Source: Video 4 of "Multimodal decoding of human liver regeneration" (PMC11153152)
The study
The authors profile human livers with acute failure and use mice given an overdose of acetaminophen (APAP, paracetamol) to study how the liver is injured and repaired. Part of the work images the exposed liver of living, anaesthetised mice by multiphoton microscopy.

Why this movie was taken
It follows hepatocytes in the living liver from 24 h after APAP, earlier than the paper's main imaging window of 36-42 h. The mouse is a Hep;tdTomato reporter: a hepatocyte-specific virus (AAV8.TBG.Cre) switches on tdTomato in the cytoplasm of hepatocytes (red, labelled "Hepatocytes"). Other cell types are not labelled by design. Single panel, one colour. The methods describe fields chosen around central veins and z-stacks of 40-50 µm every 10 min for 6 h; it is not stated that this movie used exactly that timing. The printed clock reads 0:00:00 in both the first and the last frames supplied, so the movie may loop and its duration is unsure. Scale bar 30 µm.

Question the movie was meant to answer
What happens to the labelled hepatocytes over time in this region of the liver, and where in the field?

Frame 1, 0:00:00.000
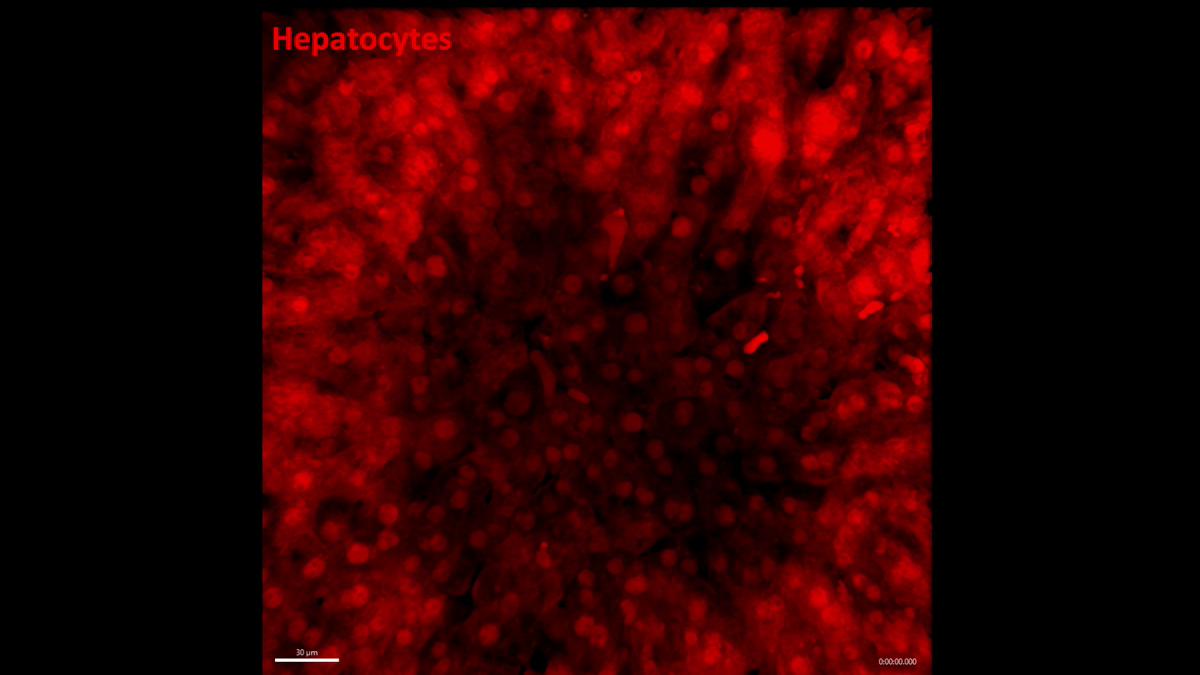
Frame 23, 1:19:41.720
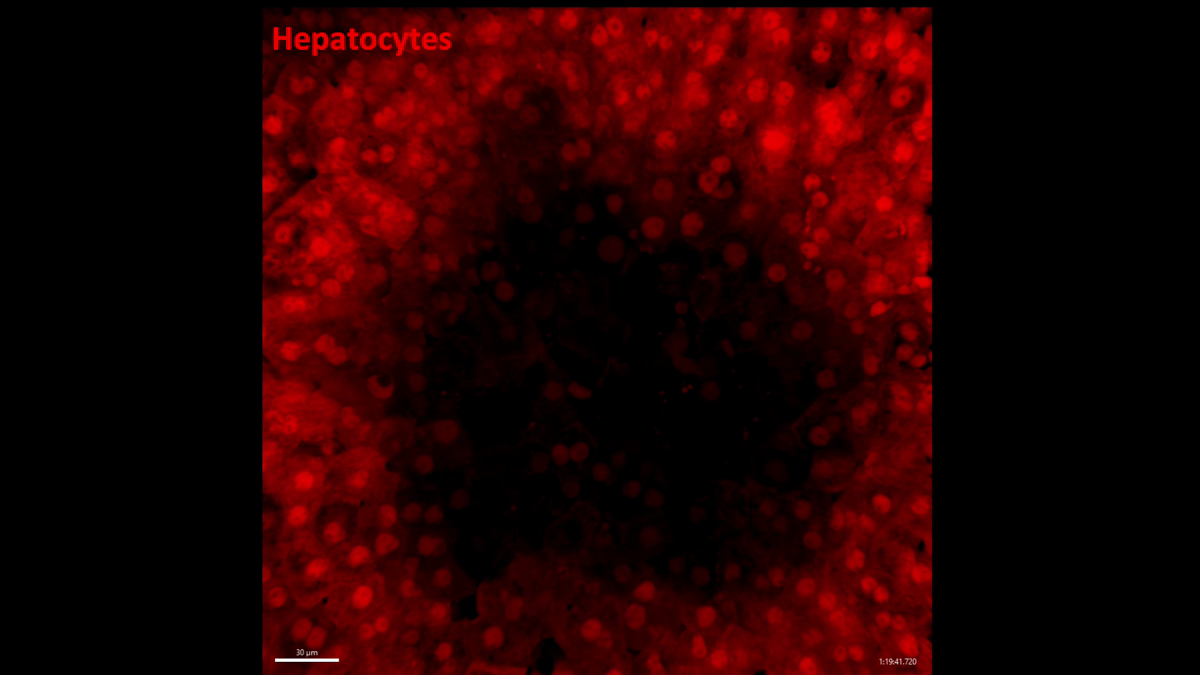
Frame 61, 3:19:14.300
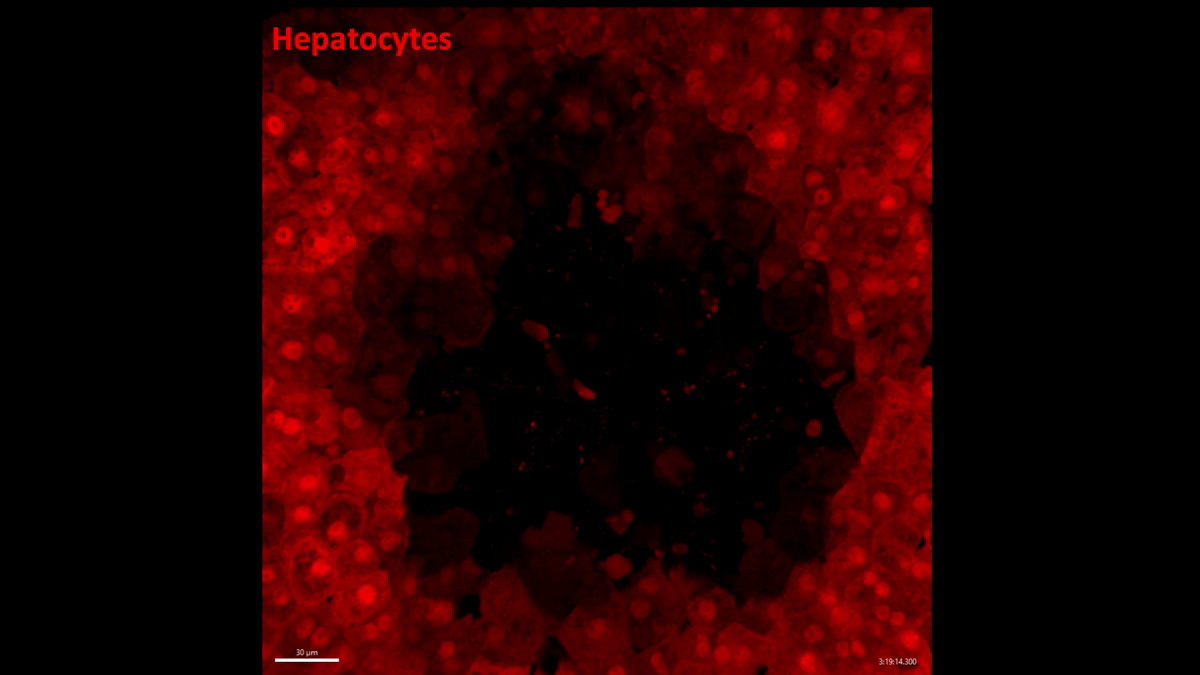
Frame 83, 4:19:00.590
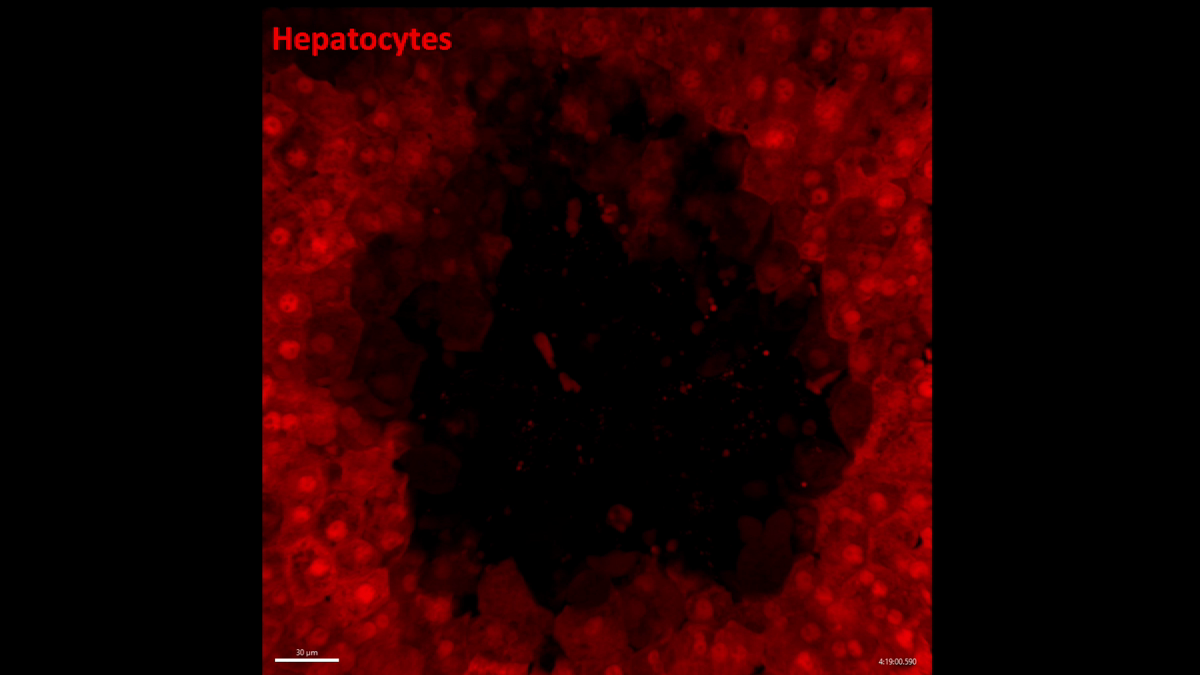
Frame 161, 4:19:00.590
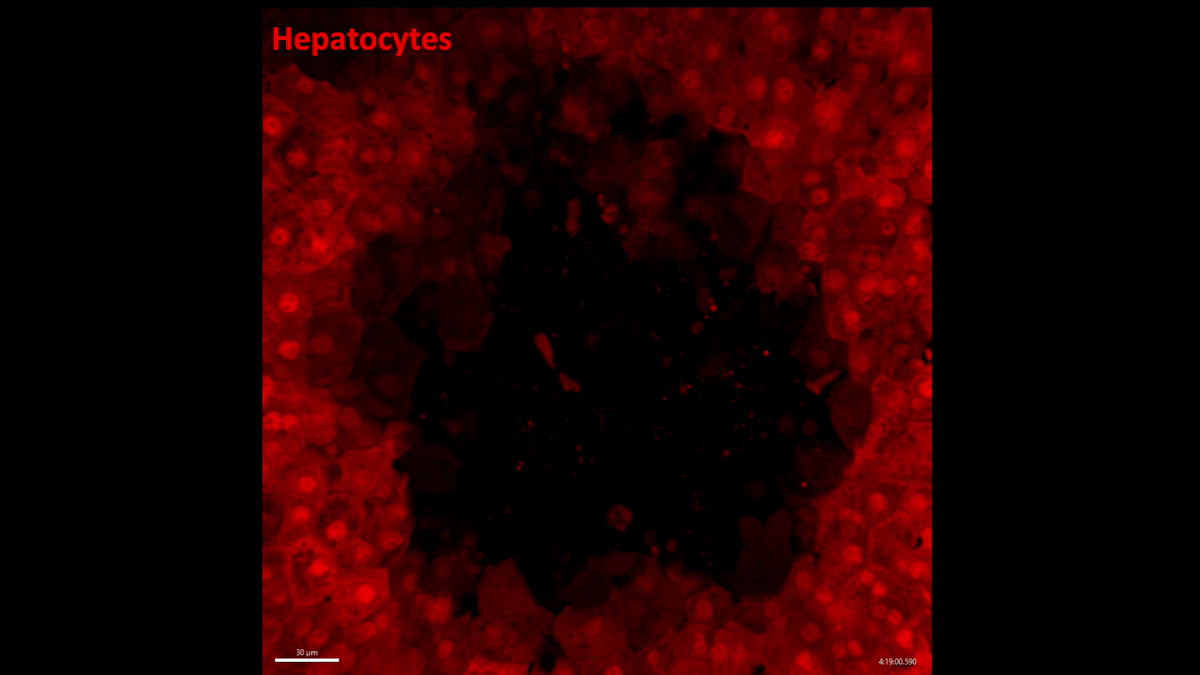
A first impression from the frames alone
Rim hepatocytes hold a dim tdTomato plateau, then empty abruptly one cell at a time. Frames: whole polygonal cells become uniformly dim, hold that level for tens of minutes to over an hour, then empty within about 10-20 min. Touching neighbours keep their label behind sharp cell borders. The right-rim and lower-margin cells lost between 4:09 and 4:19 are the clearest. Known: oncotic hepatocytes swell and bleb before rupture, and tdTomato is too large for gap junctions. Inference: a plateau is not expected from one continuously open leak. The cells may leak partially and stall or reseal, or swelling may dilute the label, with final rupture as a separate event. If so, the dim rim could be a commitment stage in which rescue is still possible. Unequal reporter expression could explain a stable dim level but not the abrupt loss.

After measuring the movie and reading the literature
Some dim dying liver cells empty suddenly
At the edge of the dead zone in a paracetamol-injured mouse liver, most dim hepatocyte patches just stay dim or fade slowly over the last hour and a half of the film, but of those that go dark, most do so within one 10-minute interval, and the cause is untested.

The movie supports sudden final loss of label in some dying hepatocytes, but not the stronger claim of a general flat plateau before it. The tests that would decide the mechanism (summed intensity through depth, an impermeant dye, another mouse, a rescue drug) cannot be run on this display movie, and one test I could run came out partly against the claim.

I removed the loop, leaving 27 time points ten minutes apart, and outlined dim patches without looking at their fate. After the focus jump, across this movie and Video 5, 68 of 87 patches simply stayed dim, usually fading a little. Seventeen lost their label, and 15 of these did so mainly in one ten-minute interval; nine had been declining first. Only three were scored as flat before the step; two of those fail inspection and one lies in an overlapping group. Earlier in the recording the picture reverses: 12 of 14 losses were gradual. Patches are not whole cells, so the number of cells is smaller.

Individual examples still look like the first reader's description. A lower-margin cell fades from 41 to 22 over 90 minutes and then reads 1, its bleb vanishing in the same interval. One right-rim spot holds 12-18 for 130 minutes before dropping to 4. A step detector fires 12 times in dim tissue and never in bright tissue, 21 and never in Video 5. These are selected cases. Several last-interval losses coincide here but not in Video 5.

Depth is the main worry. Both fields jump at 2:29-2:39, nuclei disappear from rim patches there, nine Video 5 patches more than double in brightness, and one emptying cell uncovers another.

The most economical reading is ordinary oncotic necrosis: label falls slowly, by leak or another route, and some cells then rupture. Sudden loss is seen; rupture is inferred; arrest, resealing, commitment and rescue are untested. The authors report only necrosis in real time, and Fig. 3 and Extended Data Figs. 7 and 8 do not plot this. Rupture separable from death in mouse liver is known from NINJ1 work, and partial release with resealing from HeLa cells. What is left as new is time-resolved label loss in living injured liver, from two fields that probably share one session.

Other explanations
1. Depth or projection mixing as a main cause (about 0.3): for, focal jump at t15-16, 9 Video 5 patches more than doubling in t6-t15 and 2 here brightening late, and a dim cell uncovered when an overlapping one empties. Against: outlines persist and empty in stable focus at t25-26.
2. Slow dimming by another route (halted synthesis, quenching, lower expression), then a single ordinary rupture (about 0.35 for the dim stage): for, smooth entry, persistent dimness in 68 of 87 patches. Against: several rim spots started at 0.66-0.86 of reference and fell within about two hours.
3. One continuous process, graded loss: for, 12 of 14 early losses gradual. Against: 15 of 17 late losses stepped.
4. Dilution by swelling (about 0.1): blebs seen; volume not measured.
5. Terminal or handling perturbation triggering final-interval losses (about 0.15, contributor): for, last-interval excess here. Against: earlier steps occur; no focus jump.
6. Bleaching, lateral drift, loop or splice: rejected as the cause of steps.

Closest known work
Nearest opened: PMC10307625: NINJ1 loss or antibody leaves swollen, unruptured hepatocytes after TNF/D-galactosamine, so death and rupture are separable in mouse liver. Differs: another injury, endpoints, no live per-cell traces.
PMC10657445 (opened): in cultured cells swelling and metabolic death precede NINJ1-dependent permeabilisation. Differs: culture.
PMC6115735 (opened): intravital APAP liver with Sytox Green shows centrilobular hepatocytes losing membrane integrity. Differs: no cytosolic-label kinetics in passages read.
PMC3217904 (opened): HeLa cells lose part of cytosolic protein through non-lethal pores that reseal. Differs: serum withdrawal, bulk assay.
PMC3513597 (abstract only): oncosis, blebbing, rupture.
Recalled, not opened: cultured-hepatocyte bleb growth, 'metastable state' and abrupt rupture (Lemasters, Herman); possibly the closest precedent, not found in open PMC.
Left as new: time-resolved, patch-level label loss in living APAP liver, from two fields of probably one session.

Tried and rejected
General 'flat plateau then step': rejected by the unselected count. Step as the usual mode throughout the movie: rejected, early losses 12 of 14 gradual. BIC comparison: favours step in every detected event (gain 4-34) but the detector selects steps and several traces mix moving cells. Bleaching, loop or splice, lateral drift rejected as cause of steps. Synchronous death: p=0.004 here, biased; p=1.0 in Video 5. A fall-time script crashed and was rewritten. Video 6 gave no scored control.

